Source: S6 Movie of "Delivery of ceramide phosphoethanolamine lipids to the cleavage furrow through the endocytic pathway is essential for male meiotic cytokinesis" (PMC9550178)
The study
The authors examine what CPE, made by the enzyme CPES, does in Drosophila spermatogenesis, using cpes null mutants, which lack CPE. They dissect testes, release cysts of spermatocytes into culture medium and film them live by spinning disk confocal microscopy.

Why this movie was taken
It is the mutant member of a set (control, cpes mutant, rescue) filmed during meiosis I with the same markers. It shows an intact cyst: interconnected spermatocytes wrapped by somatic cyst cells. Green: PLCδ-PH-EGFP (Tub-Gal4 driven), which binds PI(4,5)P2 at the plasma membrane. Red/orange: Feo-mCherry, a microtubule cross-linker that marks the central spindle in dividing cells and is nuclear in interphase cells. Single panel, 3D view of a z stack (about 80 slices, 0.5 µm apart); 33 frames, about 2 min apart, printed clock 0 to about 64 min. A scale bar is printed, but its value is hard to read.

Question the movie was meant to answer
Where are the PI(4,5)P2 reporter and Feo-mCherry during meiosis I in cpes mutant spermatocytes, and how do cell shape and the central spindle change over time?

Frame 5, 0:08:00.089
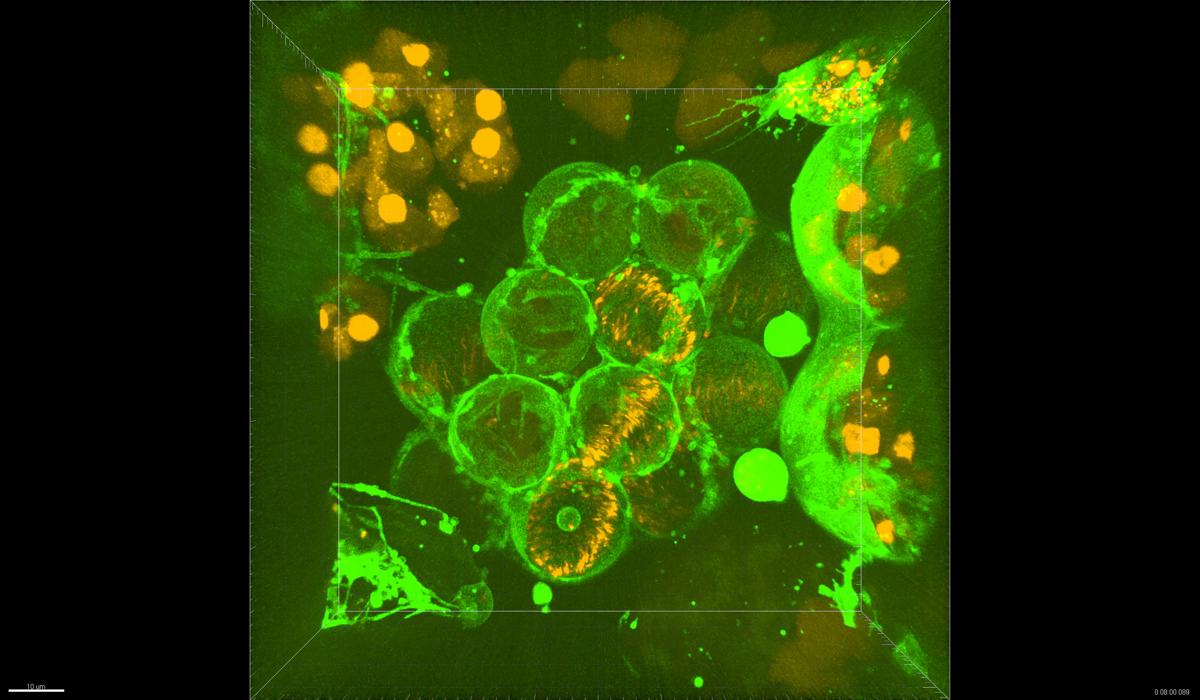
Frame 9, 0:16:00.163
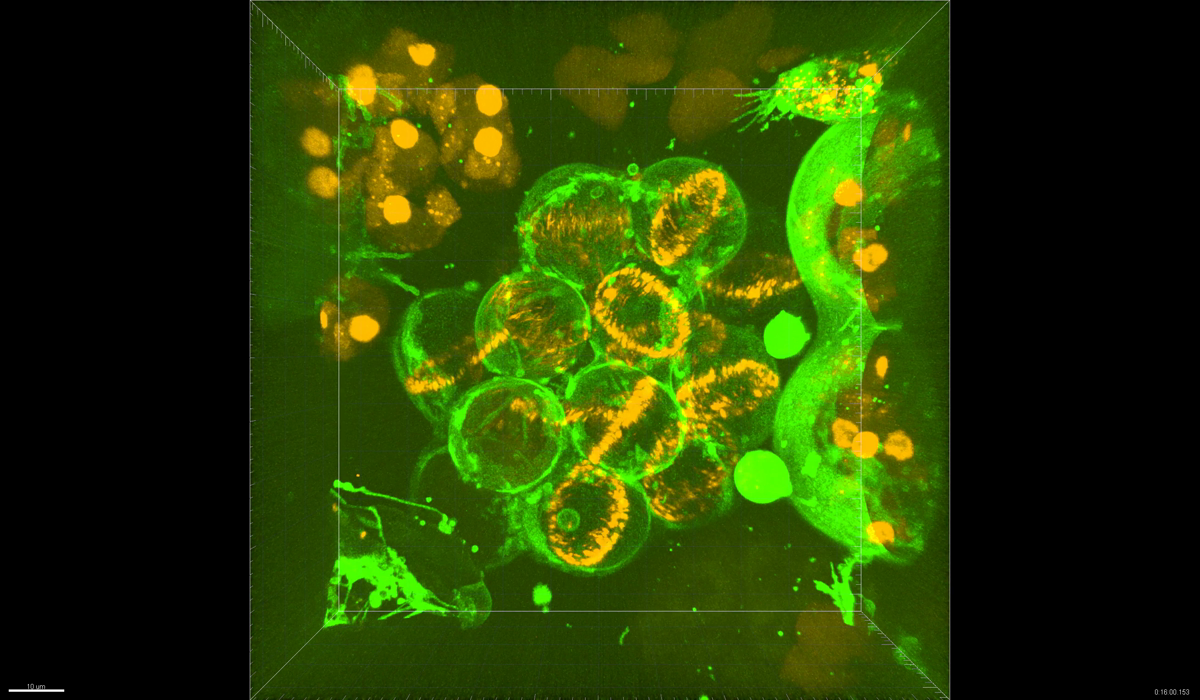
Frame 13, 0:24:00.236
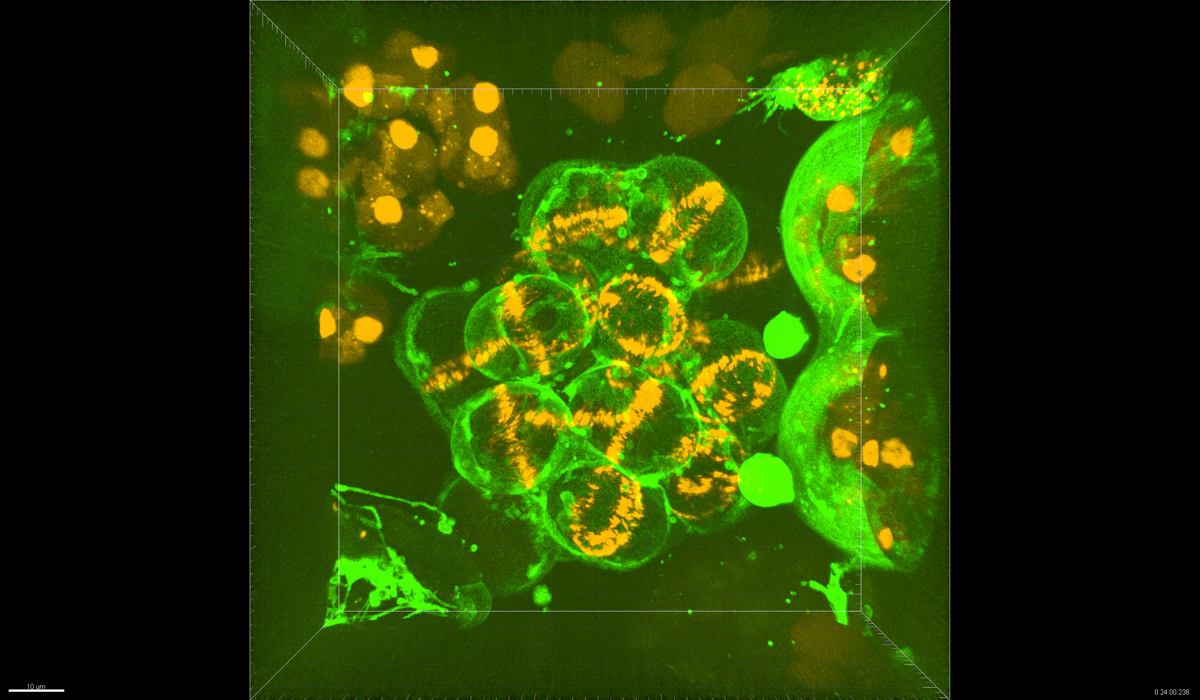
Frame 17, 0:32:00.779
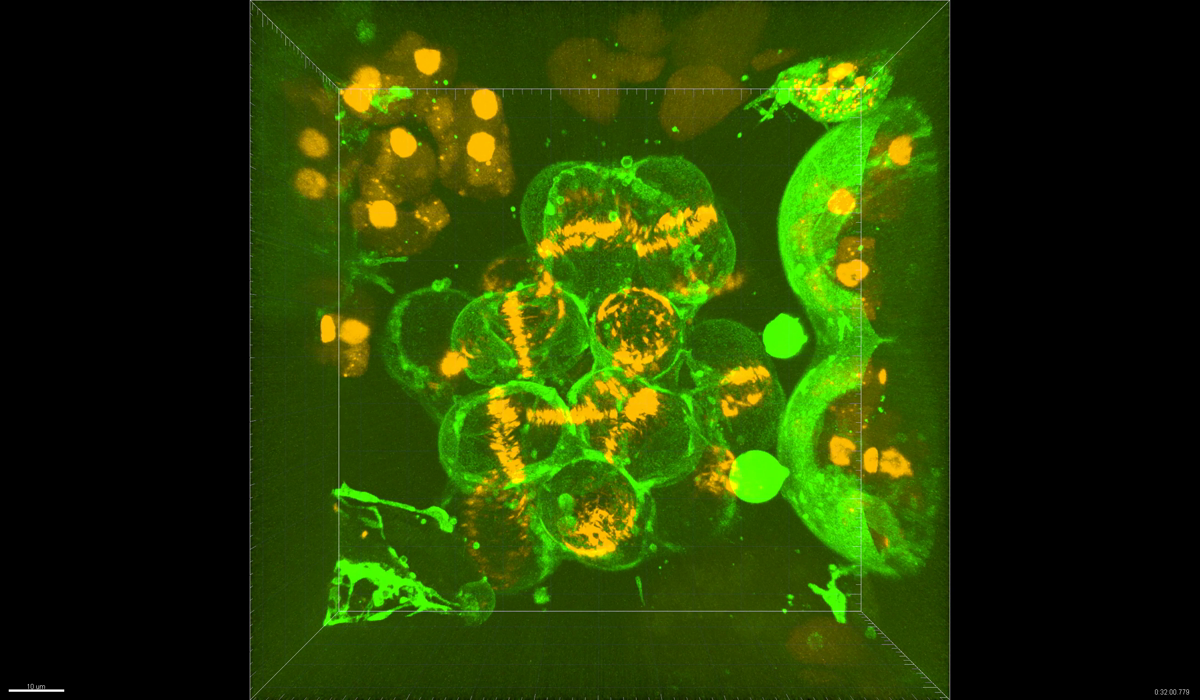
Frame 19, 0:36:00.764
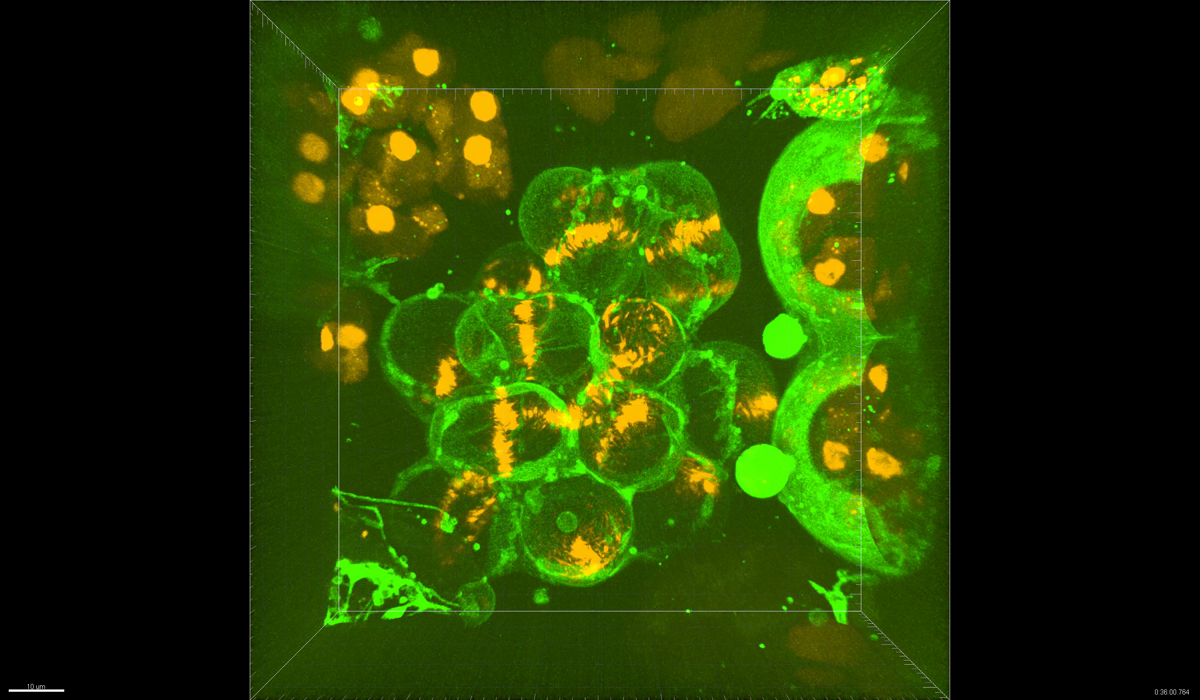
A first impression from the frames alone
Midzones assemble far apart in time but collapse into stars closer together, so later cells hold a wide midzone for less time. Seen: central and bottom cells have Feo bands or rings by about frames 4-5. The top and upper left cells have them only by about frames 9-12, and the lower-left latecomer by about frames 17-22. Yet the bottom, far-right, central, top, upper right and upper left cells all reach the dense radiating stage within about frames 19-25. The interval from band to star is therefore roughly 28-32 min in early cells, about 24-26 min in later ones and shorter still in the latecomer. Known: sisters share cytoplasm through ring canals. Inference: assembly follows each cell's own anaphase onset, while collapse may follow a signal partly shared across the cyst, such as falling kinase activity spreading through the bridges. This qualifies the earlier suggestion that each cell follows its own exit clock. Onset and star times are read by eye at 2-min spacing.

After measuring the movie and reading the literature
Cells that build spindles late lose them late
In this mutant cyst of connected fly sperm precursors, all 5 late-starting cells of the 12 tracked kept their central spindle for a time within the range of the 7 early ones, so the reported shortening in later cells was not found.

The decisive tests (3D scoring, a kinase reporter, blocked bridges) could not be run, so nothing here tests mechanism. What can be tested is whether later cells hold their midzone for less time.

Fly spermatocytes divide as sisters joined by bridges. The first reader proposed that in this cpes cyst they assemble central spindles far apart in time but collapse them closer together.

The first half is right: in 12 tracked cells, Feo bundles appear over 22 min.

The second half was not found. Feo loss spreads over 23 min. Loss rises with onset with slope 0.95 [0.39, 1.51], and all 5 late cells have durations within the range of the 7 early ones. Narrowing, the closest measure of a wide midzone, gives slope 1.11 [0.79, 2.15] in 10 cells. Per-cell strips place stars or compact bands at about frames 18-19 in early bottom and right cells, 24-27 in late top and left cells and 30-31 in the latecomer; onset to star is 31.0±3.2 min in 11 cells, scored unblinded.

Several measures lean the other way. Half-peak slopes are 0.45-0.76, centroid 0.87 and 70% width 0.84. They rest partly on saturated, overlapping signal, and intervals are wide, so modest shortening is not excluded.

A second cpes cyst, S9, agrees with constant duration: 34.9±1.7 min in 10 cells, slope 1.08 [0.85, 1.33]. The control cyst S5 gives the strongest contrary hint: 3 of 5 late cells are shorter than all 6 early ones, and the 25% area slope is 0.67 [-0.03, 0.96], though the centroid slope is 0.92 [0.48, 1.09]. I therefore limit the claim to the two cpes cysts. In S3 and S7 the latest cells finish last, by view only.

The simplest account is that each cell keeps its midzone for a similar time after it starts; a timer within each cell is an inference. This fits the nearest opened paper, PMC5957430, where cysts progress almost synchronously, and exit licensed within each cell.

The source paper's Fig 4 and S7 Fig show mutant midzone failure, furrow regression and a star-like Feo cluster. I found no comparison of timing between sisters. The claimed shortening looks like a by-eye timing error, and what remains is ordinary.

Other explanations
1. Collapse signal shared through ring canals. For: S6 slopes below 1 listed above; S5: half-peak area slope 0.59 [-0.08, 1.03], r(duration, onset) -0.59; 25% area 0.67 [-0.03, 0.96], r -0.54 (this interval excludes 1); half-peak intensity 0.57 [-0.50, 1.02], r -0.43; narrowing slopes 0.70-0.82, intervals including 0 and 1; 3 of 5 late S5 cells shortest of all. Against: S6 25% area, narrowing and stars; S9 slope 1.08; S5 centroid slope 0.92 [0.48, 1.09]. A strong form (slope near 0) is disfavoured in S6 and S9; a weak one is not excluded. About 12%.
2. By-eye reading error as the source of the reported convergence. For: the reader put the late top and upper-left stars within frames 19-25; strips place them at about 24-27, the latecomer at 30-31. Against: my own eye scores were unblinded. About 80%, compatible with the best explanation.
3. Projection and overlap. B, M, A share pixels with neighbours; dropping them changes slopes. A contributor in either direction.
4. Bleaching ending all signals together. Against: reference nuclei keep 86% and loss spreads over 23 min. Under 3%.

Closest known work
Nearest: PMC5957430 (opened by passages). Same: live 16-cell Drosophila spermatocyte cysts progress 'almost synchronously' with similar dynamics within a cyst; M I 58±6 min over 13 cysts. Different: chromosome and kinetochore markers, wild-type focus; midzone lifetime per sister not found in the passages read. What is left as new is only a per-cell Feo lifetime table in two cpes cysts, an ordinary pattern.
PMC8870657 (opened by passages): review; cysts divide in synchrony, ring canals suggested to share signals. Same idea of coupling; no midzone collapse timing seen.
PMC6706241 (opened by passages): Cyclin B degradation through anaphase and a midzone Aurora B 'ruler' license exit in Drosophila and human cells; not about cysts.
PMC9550178: source paper.

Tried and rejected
Half-peak intensity durations (S6 slopes 0.45-0.64) go against my reading; given less weight because peaks saturate and neighbours cross the ROIs, but reported. Cell exclusions (L, B, M, A) gave slopes 0.70-1.43, none near the zero a strong shared signal predicts. Narrowing failed for A (ring fragments) and mostly B (overlap). A first script crashed on missing values and was rerun. S9 cell k was skipped (hidden); S9 cell g's intensity onset (3.5) is contaminated, its area onset is 9.2. S3 not quantified (rotation, GFP overlap); S7 viewed only. Eye scores unblinded.

